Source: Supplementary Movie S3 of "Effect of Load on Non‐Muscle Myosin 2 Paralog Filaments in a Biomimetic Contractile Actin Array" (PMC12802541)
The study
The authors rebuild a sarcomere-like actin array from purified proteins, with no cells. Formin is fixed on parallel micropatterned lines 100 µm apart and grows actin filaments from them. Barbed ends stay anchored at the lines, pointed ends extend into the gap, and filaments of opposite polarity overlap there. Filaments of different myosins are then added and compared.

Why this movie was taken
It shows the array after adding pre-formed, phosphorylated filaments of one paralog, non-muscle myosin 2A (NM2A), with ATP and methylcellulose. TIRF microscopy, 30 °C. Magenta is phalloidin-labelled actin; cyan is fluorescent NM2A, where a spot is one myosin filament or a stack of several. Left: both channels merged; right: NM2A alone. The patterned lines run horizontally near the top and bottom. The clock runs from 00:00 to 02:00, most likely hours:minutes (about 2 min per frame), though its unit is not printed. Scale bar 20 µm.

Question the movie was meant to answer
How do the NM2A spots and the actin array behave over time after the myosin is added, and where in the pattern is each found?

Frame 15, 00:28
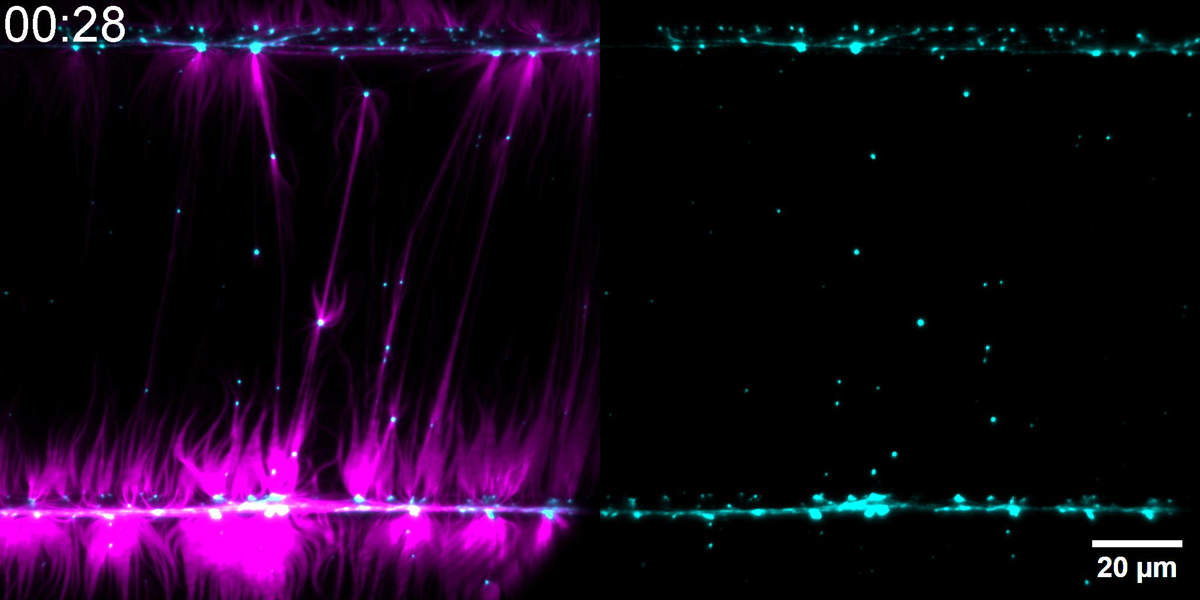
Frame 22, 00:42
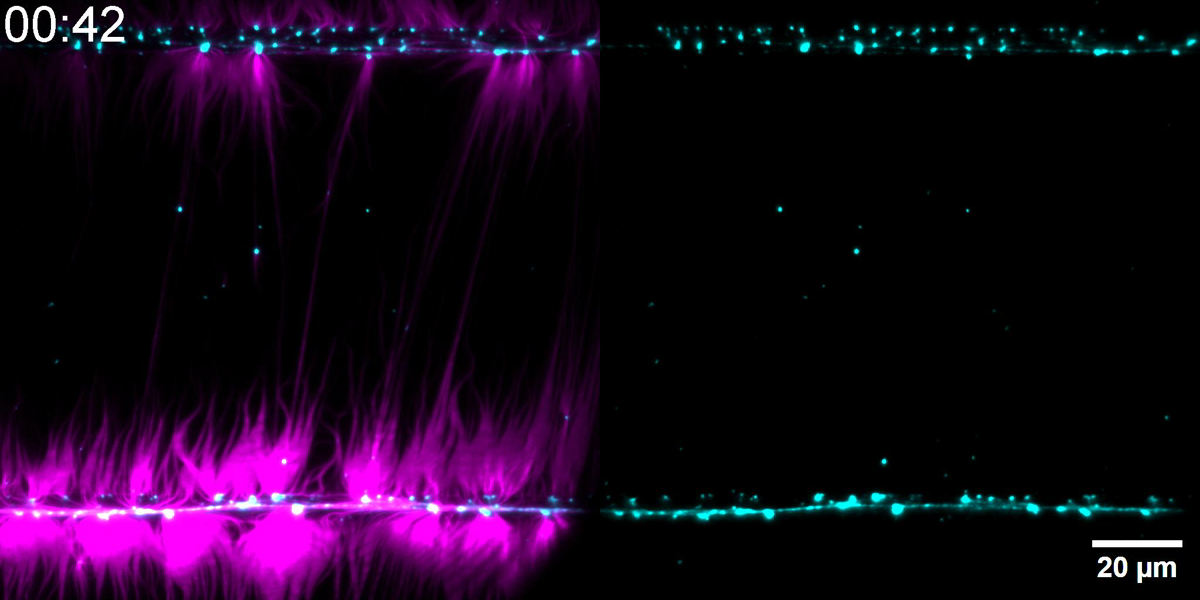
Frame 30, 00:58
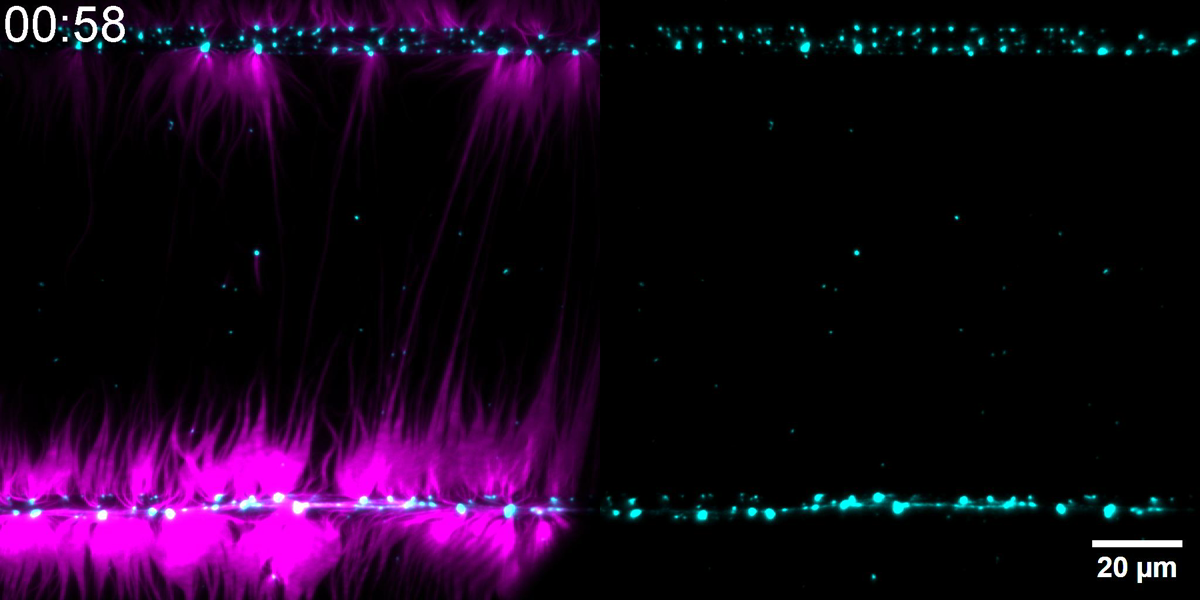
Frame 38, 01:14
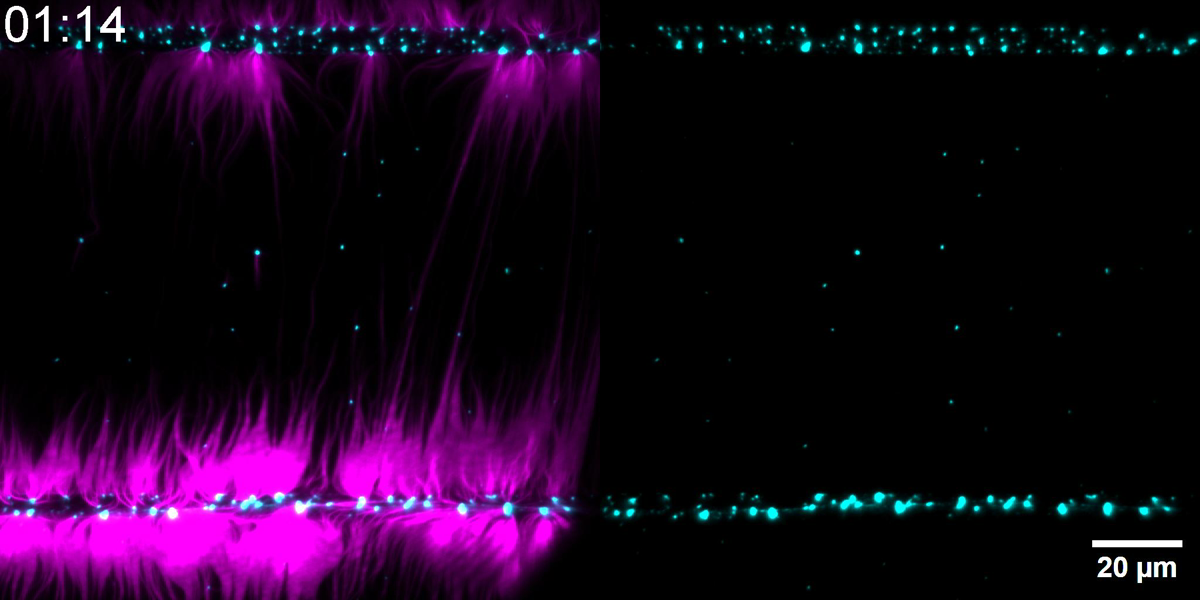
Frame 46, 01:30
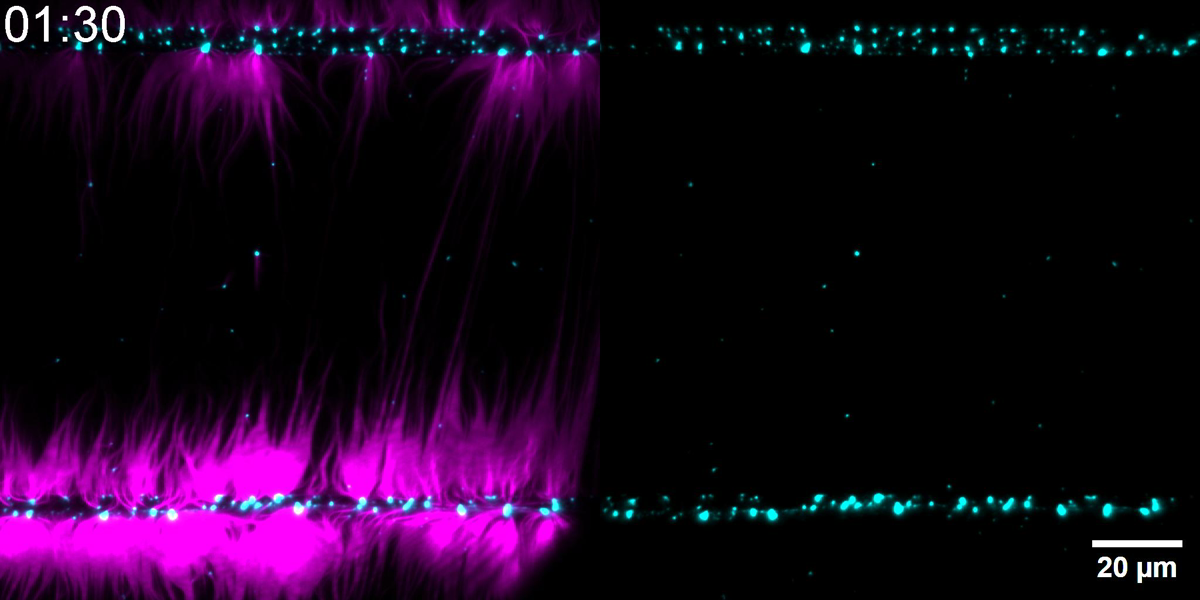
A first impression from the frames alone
An immobile NM2A spot reels actin past itself, then keeps hold of the filament end for about an hour. Frames: the spot never moves. Its actin wisp lengthens from about 3 to 8-9 µm, mostly before 00:58, and stops growing once the link to the upper line is lost. The wisp is then still held at 02:00. Knowledge: surface-held myosin heads push actin pointed end first. Inference: this spot acts as a one-filament gliding assay inside the array. When the broken barbed end reaches the heads, they may hold it instead of letting go. Such end-dwelling without formin would help explain why NM2A clusters stay at the lines. Where the slack came from is unexplained: filament slippage, initial slack and formin elongation under pull are all possible.

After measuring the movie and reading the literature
Stuck myosin spot gathers actin, keeps holding it
In one clear case in one movie, a myosin 2A cluster fixed in mid-gap slowly gathered actin on one side while a thin strand tied it to the upper line, stopped when that strand was lost, and held the tuft by one end for another 70 minutes.

What cannot be tested comes first. No marker shows which filament ends the spot holds, and no ATP-free or inactive-myosin control exists, so both the barbed-end hold and its mechanism remain inference. The clear event is 1 of 6 immobile mid-gap spots, in one movie.

In this array actin is anchored by its barbed ends at two lines, and NM2A tears it apart and retreats to the lines. One bright NM2A spot stays in mid-gap. It forms by merging in the first 16 min and is then fixed to about 0.1 µm, with negligible drift.

While a thin strand joins the spot to the upper line, actin builds up on its lower side. Between 00:28 and 00:50 the tuft grows from about 3 to 9 µm and its actin rises about fivefold. A small NM2A spot appears near the strand at 00:42, and by 00:50 it is running to the upper line with an actin tail, the strand parted behind it. Growth stops within about one frame, earlier than the reader's 00:58. The tuft then sways from the spot for 70 min, losing about 17% of its signal while actin elsewhere does not fall. Other NM2A spots keep moving at 18-32 nm/s, so the chamber is still active; this spot's own heads may not be.

The direction fits held heads pulling upper-line filaments through pointed end first, but the rate, about 4 nm/s, is well below free movement. A second spot has a faint tuft on the opposite side. It shows no steady growth and near-noise link signal, so it supports only a one-sided hold. Three other stuck spots have no steady tuft.

The 'one-filament gliding assay' needs correcting. The tuft is about nine times denser than the strand, holds more actin than the straight strand could yield, and has prongs. It is probably several severed filaments delivered along the strand, which removes the slack puzzle; formin growth is unlikely, as the mix lists no monomer. Inactive heads in a stuck aggregate remain a strong rival.

The paper reports the ingredients: severing, actin as cargo, and NM2 holding on. The event is not in the text, legends or Figs. 2-4; supplementary figures were read only as legends. Parking of NM2 at filament ends in methylcellulose was already published by the same field. What is left is the inverted geometry and the long hold, once. Other movies give no fair test.

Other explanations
1. Hold by inactive or rigor-like heads in a surface-stuck aggregate, barbed ends irrelevant. For: immobile, very bright saturated stack; no control excludes it. Against: actin was gathered until the cut, though a stack may mix active and dead heads. About 30%.
2. Tuft of mixed filaments held by tug of war, or by methylcellulose bundling or sticking. For: methylcellulose present, several filaments. Against: strictly one-sided, free end sways. About 15%.
3. Wisp entering the TIRF field, or display clipping. For: clipped black level. Against: growth tracks the link; link dim even near the spot (about 12-14 vs 46-51 units at 10-12 px above and below, frames 21-25). About 5%.
4. Growth in place or formin elongation under pull. Against: chambers washed and no G-actin listed in the motility mix. About 5%.
5. The link never belonged to the wisp; arrest coincides by chance. For: one event only. Against: timing within about one frame. About 8-10%.

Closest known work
Nearest, opened by keyword: PMC5829915 (Melli 2018). In methylcellulose NM2B filaments reach the actin end, do not detach and accumulate ('parking'); most NM2A filaments 'moved to the end of the actin filaments or became stuck at actin-actin junctions' (133 nm/s). No formin is mentioned in the passages read. Same: end dwelling of NM2 in methylcellulose. Left as new: the inverted geometry (myosin fixed, actin gathered) and a 70-min hold, in one clear NM2A case.
PMC7175421 (Mosby 2020, opened by keyword): myosin II at plus ends proposed to catch and pull neighbouring filaments; dwells of seconds.
PMC6858320 (not opened; abstract): actin sliding on immobilised myosin II does not enhance barbed-end depolymerisation.
PMC12056559 (not opened; abstract): simulated gliding with an imposed pinned end.

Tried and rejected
Drift and duplicated frames. Global ATP loss: other spots still move late. Wisp at every immobile spot: no, 3 of 6 have none. The mirror spot as a full repeat: no, it shows no steady growth. The small spot's shift as a marker of actin flow: dropped, 3 px and reversed next frame. Single filament reeled from an anchored end: disfavoured by mass. Slack in the link: straight from frame 13. Formin elongation: no monomer listed. Repeat in S2 or S5: not found. Uniform bleaching as the cause of the wisp's 17% fall: not established, since actin elsewhere rises.

